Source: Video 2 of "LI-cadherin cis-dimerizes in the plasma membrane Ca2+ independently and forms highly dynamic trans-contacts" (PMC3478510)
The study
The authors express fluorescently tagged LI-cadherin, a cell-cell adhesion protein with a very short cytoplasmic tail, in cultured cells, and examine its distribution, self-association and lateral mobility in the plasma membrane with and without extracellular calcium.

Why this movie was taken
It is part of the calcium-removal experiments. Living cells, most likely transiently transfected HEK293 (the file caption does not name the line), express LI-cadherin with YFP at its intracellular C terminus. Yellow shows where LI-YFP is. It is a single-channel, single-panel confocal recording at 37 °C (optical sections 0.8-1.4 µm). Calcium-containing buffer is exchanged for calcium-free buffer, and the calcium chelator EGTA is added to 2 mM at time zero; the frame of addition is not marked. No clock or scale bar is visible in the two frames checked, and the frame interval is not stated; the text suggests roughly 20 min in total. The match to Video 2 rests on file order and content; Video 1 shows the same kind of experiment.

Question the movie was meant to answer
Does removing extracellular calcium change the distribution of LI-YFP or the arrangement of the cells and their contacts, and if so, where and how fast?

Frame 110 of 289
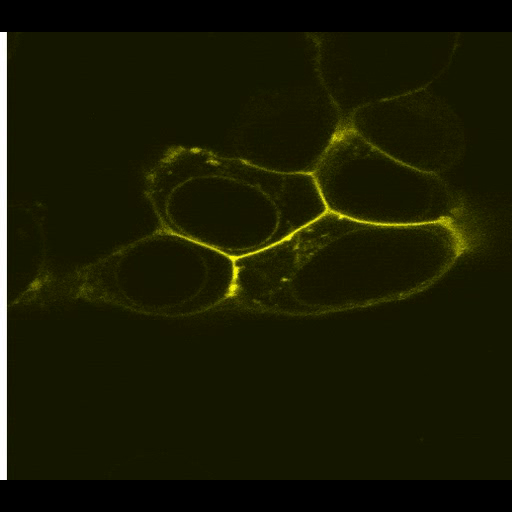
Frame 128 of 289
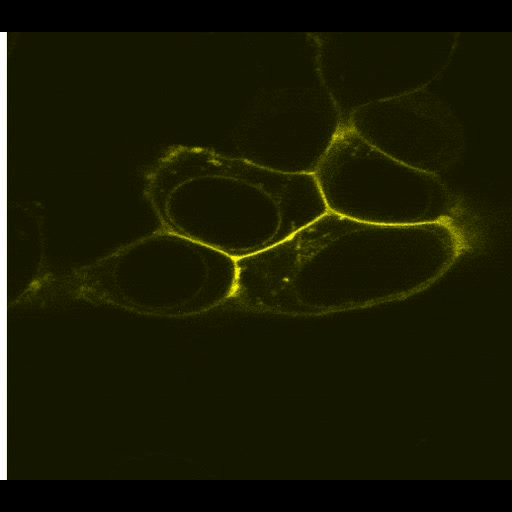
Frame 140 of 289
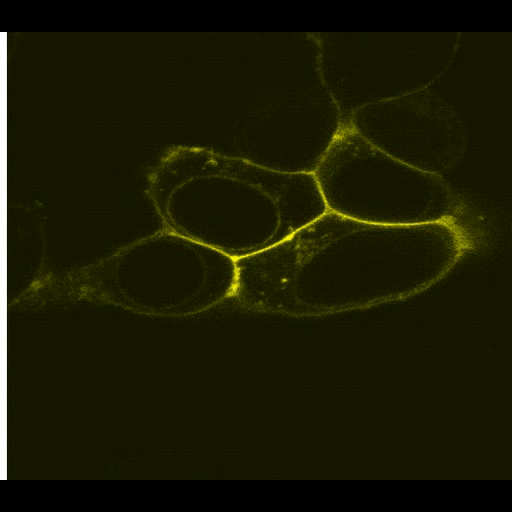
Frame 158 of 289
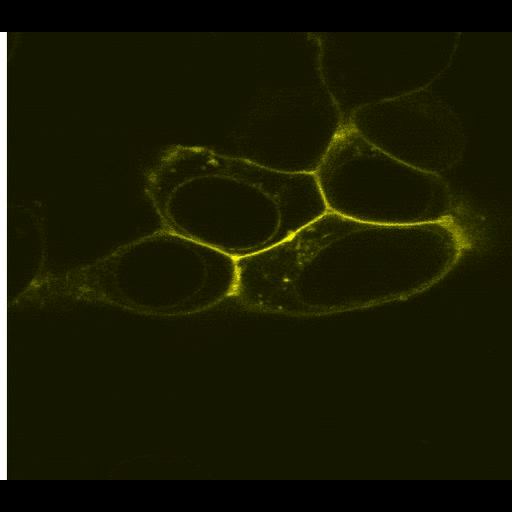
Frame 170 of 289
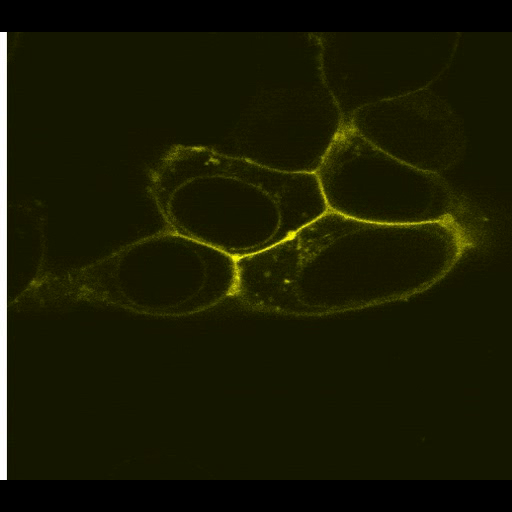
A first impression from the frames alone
Closed cell corners change from sharp kinks to smooth arcs, as if the side contacts stop pulling on them. Seen: until about frame 98 the lower corner is a pointed V between straight contacts, and the upper end of the contact between the upper left and upper right cells has a sharp kink. In late frames (clearest from about frame 212) the underside of the upper left cell is nearly one smooth curve and the contact with the upper right cell is a smooth bow. The corners stay closed and near their original places. Established: the angles at a junction reflect the balance of tensions of the contacts that meet there. Inference: the short contact between the lower cells may have lost its pull on the lower corner, so cells can uncouple mechanically while still touching. The earlier notes judged arrangement mainly by closed corners and nuclear position, so they would miss this. Rounding driven by swelling or contractility after buffer exchange, or a changed focal plane, could look similar.

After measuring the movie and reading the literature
One cell corner blunts slightly after calcium loss
After calcium removal one pointed three-cell corner becomes very slightly blunter without visibly opening, while the corner next to it opens, as the paper already shows; whether any contact stopped pulling was not tested by this movie.

The decisive tests for this idea cannot be run on this movie. Whether a contact stopped pulling needs ablation or a tension readout, and whether membranes parted needs a membrane dye. What can be tested is shape, in one group of cells.

LI-cadherin binds neighbouring cells only in calcium. LI-YFP starts leaving the contacts at scan 10-11 of 29. Afterwards the lower three-cell corner becomes blunter: the membrane lies 2.4 px from the point where the long contacts would meet, against 1.2 px before. Blurring or dimming early scans does not imitate this, and nothing was drifting beforehand. The effect is real but tiny, about 0.15 µm by the figure's scale. The contact with the upper-right cell also tilts and bows, though the upper-left cell's own corner there sharpens rather than smooths.

If the short contact had lost its pull, the wide V between the long contacts should open. It opens by 1.9° in scans 13-18 and then returns to baseline; the upper-left cell's edge gives about 3° late, a measure that heavy blur also raises. That is weak and inconsistent evidence, neither support nor refutation.

I first favoured membranes splitting apart at the corner. A test for an enclosed gap, which readily finds the known opening in the middle junction, finds none at the lower corner. Across two movies 2 of 4 three-cell corners open. So the reader was right that the lower corner stays closed, and wrong if this is meant for all corners. The short contact spreads to 18 px with constant light; tilt and separation both fit.

My best reading is local relaxation of sharply bent membrane after bond loss, with general rounding added; Video 1 shows a contact straightening and a free top bulging. The cause is inferred. Timing does not help: the blunting could have begun anywhere between scans 4 and 15, so I withdraw the delay I first reported.

The paper covers the core. Fig. 3 shows the neighbouring junction of this very movie opening, and the text explains it as relief of strain at high curvature. Fig. 4C shows the same cells and the lower corner with and without calcium, without comment on shape. Gaps at tricellular contacts after EGTA are also known from pancreatic cells. What remains is an unreported, very small blunting of one corner that stays closed: ordinary, and of low interest unless a tension experiment follows.

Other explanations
1. The short contact lost its pull (first reader), 20%. For: the tip moves towards the upper-left cell; the corner shows no gap; the wide angle opens 1.9° in scans 13-18 and the cell-edge angle about 3° late. Against: the ridge angle returns to baseline (p=0.15), so no sustained opening. Untested: laser ablation or a tension readout.
2. General rounding, swelling or contractility, 15% alone. For: the free top in Video 1 bulges about 20 px; change continues to the last scan. Against as sole cause: nucleus area rises at most about 5%.
3. Focus or tilt change, 10% for the lower corner, about 25% for the upper bow. For: the upper-right wall sharpens and the short contact becomes oblique. Against: steady nucleus; blur works the wrong way.
4. Dimming or compression: dim/noise control negative.

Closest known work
Nearest: PMC3478510 (opened; source): same cells, adjacent corner opening, read as strain relief. Left over as new: a roughly 0.15 µm blunting of one corner that does not open.
PMC3536962 (opened, passages): gaps form at tricellular contacts of HPAC cells from 5 min after EGTA; fixed cells, tight-junction proteins, no angles.
PMC3722483 (opened, passages; review): cadherins lower interfacial tension and couple cells mechanically; framework only.
PMC1444913 (opened, passages): calcium depletion drives contractile F-actin rings; supports the contractility rival.
PMC11888364, PMC13741950, PMC6148251: not opened, search openings only.

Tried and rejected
Withdrawn from my first report: a five-scan delay (gap onset range 4-15); 'far angle does not change' without qualification (transient +1.9°, edge +3°); splitting as the likely cause at the lower corner (gap test negative).
Controls: blur and dim/noise do not create the ridge blunting. Edge-based gap falls back to 1.6-1.9 in scans 27-29 while the edge angle rises, so edge and ridge disagree at the end. Width fit of the short contact unusable (two rows jumped to 40 px). Scan 28 ridge mistraced in a check, recovered in a check. The Video 1 scan splitting counted scans twice; every second one was used. Six searches found no corner-angle measurement after LI-cadherin unbinding.

